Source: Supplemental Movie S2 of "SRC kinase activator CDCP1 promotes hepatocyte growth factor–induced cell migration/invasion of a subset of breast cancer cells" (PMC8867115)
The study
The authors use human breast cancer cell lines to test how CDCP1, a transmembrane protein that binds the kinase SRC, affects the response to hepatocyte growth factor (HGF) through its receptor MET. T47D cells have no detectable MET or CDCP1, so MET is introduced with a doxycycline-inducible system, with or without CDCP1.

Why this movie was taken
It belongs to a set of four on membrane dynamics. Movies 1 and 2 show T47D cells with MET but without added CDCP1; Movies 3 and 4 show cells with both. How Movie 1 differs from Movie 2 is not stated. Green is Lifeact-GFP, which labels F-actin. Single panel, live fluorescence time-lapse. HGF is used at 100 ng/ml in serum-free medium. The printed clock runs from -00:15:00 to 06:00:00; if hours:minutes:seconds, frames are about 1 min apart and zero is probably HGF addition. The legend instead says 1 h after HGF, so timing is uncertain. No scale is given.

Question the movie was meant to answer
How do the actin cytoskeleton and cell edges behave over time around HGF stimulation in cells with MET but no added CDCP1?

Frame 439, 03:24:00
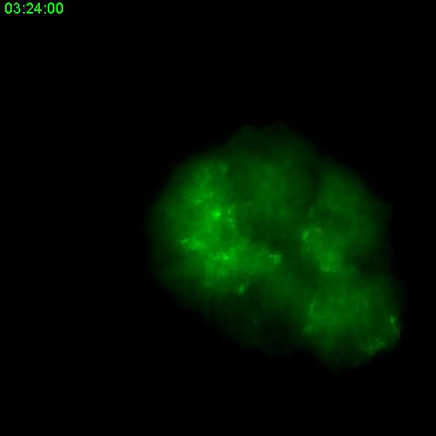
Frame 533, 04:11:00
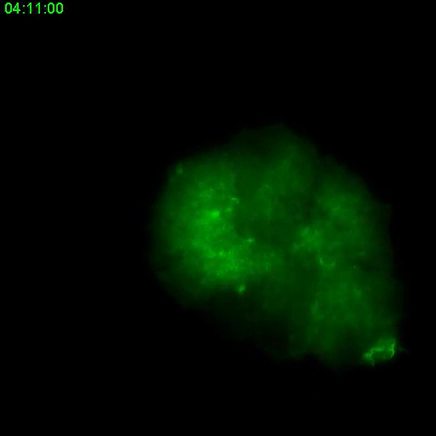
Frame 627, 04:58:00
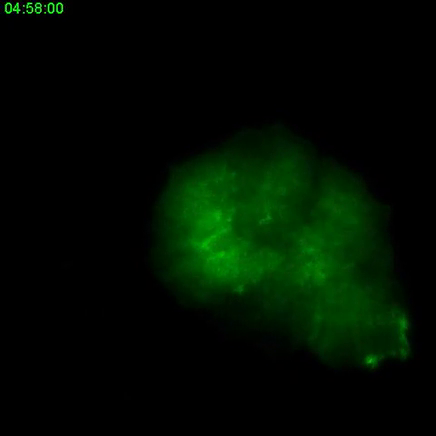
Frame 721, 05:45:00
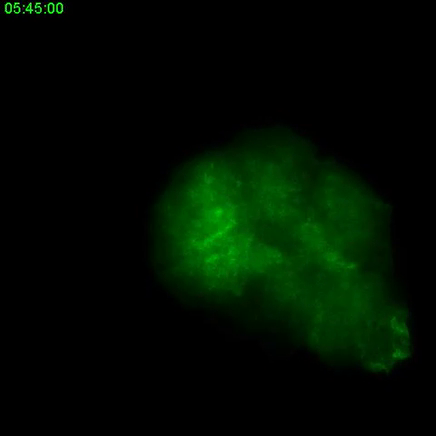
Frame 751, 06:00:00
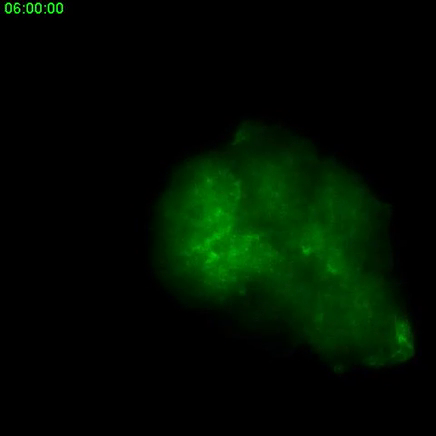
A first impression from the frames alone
The dense F-actin clump marks the corner's stalls and retractions, while advance goes with thin, open actin lines. Seen: the corner alternates between a compact Lifeact clump (about 227-242, 259-275, 306-317 and 360 min) and open lines or folds along the margin (about 204-221, 251, 283-298 and 321-345 min). The margin draws back as the clump gathers at 227 min and is narrowed to a dense tip at 306-313 min, while new ground is gained or regained in the open phases. Known: lamellipodia that fail to adhere can fold back as ruffles, and a spread thin sheet looks dimmer in widefield than a folded one. Inference: peak Lifeact brightness here reports failed, folded protrusion rather than productive advance, so scoring HGF response by bright actin could mis-rank cells. The clump phases look loosely repeated, at tens of minutes, but sparse sampling cannot establish a period.

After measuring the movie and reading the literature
Actin clumps gather flanks, not a failing tip
At one corner of one HGF-treated breast cancer cell, bright actin clumps form as the sides of the corner draw in and disperse as they spread again, but the tip is not pulled back, and the corner gained most of its ground in its brightest stretch.

Untested first: nothing here reports adhesion, membrane folding or height, so 'failed protrusion' as a mechanism cannot be judged, and all numbers come from one corner of one cell.

What is there. From about 195 min, one corner of a MET-only T47D group alternates between a compact Lifeact clump and open lines. Using every clock minute with drift corrected, corner area falls as the clump builds and recovers as it disperses (rate correlation -0.59, no circular shift as strong; sign stable across centres and thresholds). Blur cannot produce this: a bright blob planted on a still edge enlarges the measured area.

Where the margin draws in. The flanks of the corner are drawn in at 10 or 11 of 11 clumps, depending on threshold; the tip at only 2 or 3 of 11. Frames 569-581 show a dim lobe and two bright lines gathering into one patch at a tip that stays put, reopening by frames 587-591.

Where the first account fails. The tip gained about 17 px between 227 and 275 min, the clump-rich stretch, and gained nothing in the three 'open' windows. Over sliding 15 min, tip gain rises with Lifeact (r 0.81), though non-overlapping bins are inconclusive for brightness (rho 0.36) and one episode drives it. In the account's favour, the tip lost 2.8 px at 306-317 min and area rose a little in two open windows. The named windows are mixed and the spacing near 14 min is no more regular than correlated noise.

Explanation. Most simply, peripheral ruffling: lobes sweep in and pile up while the corner slowly moves out. About half of the clump's gain is extra corner Lifeact, so redistribution and new actin may both contribute.

Other movies. Not clearly repeated. Flanks draw in at 6/8, 21/32 and 30/44 margin clumps in movies 1, 3 and 4, but distant margin does so at 7/8, 16/32 and 28/44. Sector tests show no negative coupling there. Both tests are weak, recovering the known corner poorly.

Literature. The paper calls these ruffles, says HGF did not induce lamellipodia in T47D, and the figures opened plot no edge dynamics. Ruffling with net advance is known in MDA-MB-231 (PMC12752515); ruffling from poor adhesion in fibroblasts (PMC4167701). What remains is a single example of flank draw-in onto a stable tip. Interest is low.

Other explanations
1. Reader's reading, clump = failed, unproductive protrusion: fits the flanks for a few minutes and the 306-317 min window; fails for the tip (retracts at 2-3 of 11 clumps) and for net advance at 227-275 min. Adhesion failure itself untested. About 0.1 as stated.
2. Blur, threshold, drift or focus artefact: planted blobs give the opposite sign, drift corrected, focus proxy uncorrelated, sign robust to centre and threshold. Under 0.05 for the flank result; blur may well explain the +1 px at the tip. Sheets thinner than threshold could mimic some area loss.
3. New polymerisation or actomyosin condensation during retraction: corner Lifeact is about 7% higher in bright than dim minutes, so a contribution is likely. About 0.4 as a component.
4. Slow advance caused by the clumping, or coincidence: one episode; direction cannot be told.
5. Regular oscillator: not supported (p 0.09).

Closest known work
Nearest: PMC12752515 (opened): MDA-MB-231 lamellipodia ruffle constantly and extend farther than they retract, so ruffling accompanies net advance; measured by kymograph. Same: ruffle retraction with net gain. Differs: cell line, no HGF here, Rap2 focus, no flank/tip split. Left as new: only that the drawing-in is on the flanks while the tip stays, at one corner.
PMC4167701 (opened): fibroblast lamellipodia lacking stable adhesion ruffle; adhesion restores cycles. Same: the failed-adhesion idea. Differs: adhesion imaged.
PMC3914813 (opened): model of repeated protrusion and retraction, agreeing with actin bundle formation during retraction (Burnette et al., Koestler et al.). Differs: model.
PMC4029798 (opened): Rac1 activation in PC-3 gives extension, then peripheral ruffling, separable by PI3K inhibition.
PMC3817791 (opened): HGF induces Rac1-dependent dorsal ruffles in fibroblasts; no peripheral cycle.
From memory only, not found: a paper on ruffles as indicators of inefficient lamellipodial adhesion.

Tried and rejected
Tip displacement vs clump at minute scale (null); edge velocity vs clump level at zero lag (null; coupling is in levels and rates); periodicity (not above AR1 noise); focus or global brightness as cause; area-actin sector tests elsewhere (positive or near zero in movies 1, 3, 4; main corner near zero with 18 sectors); clump-event test elsewhere (weak, not specific against distant margin in movies 1 and 4); planted-blob control. A check returned nothing and was rerun as 27 and 28. Not possible here: membrane, paxillin or TIRF imaging.

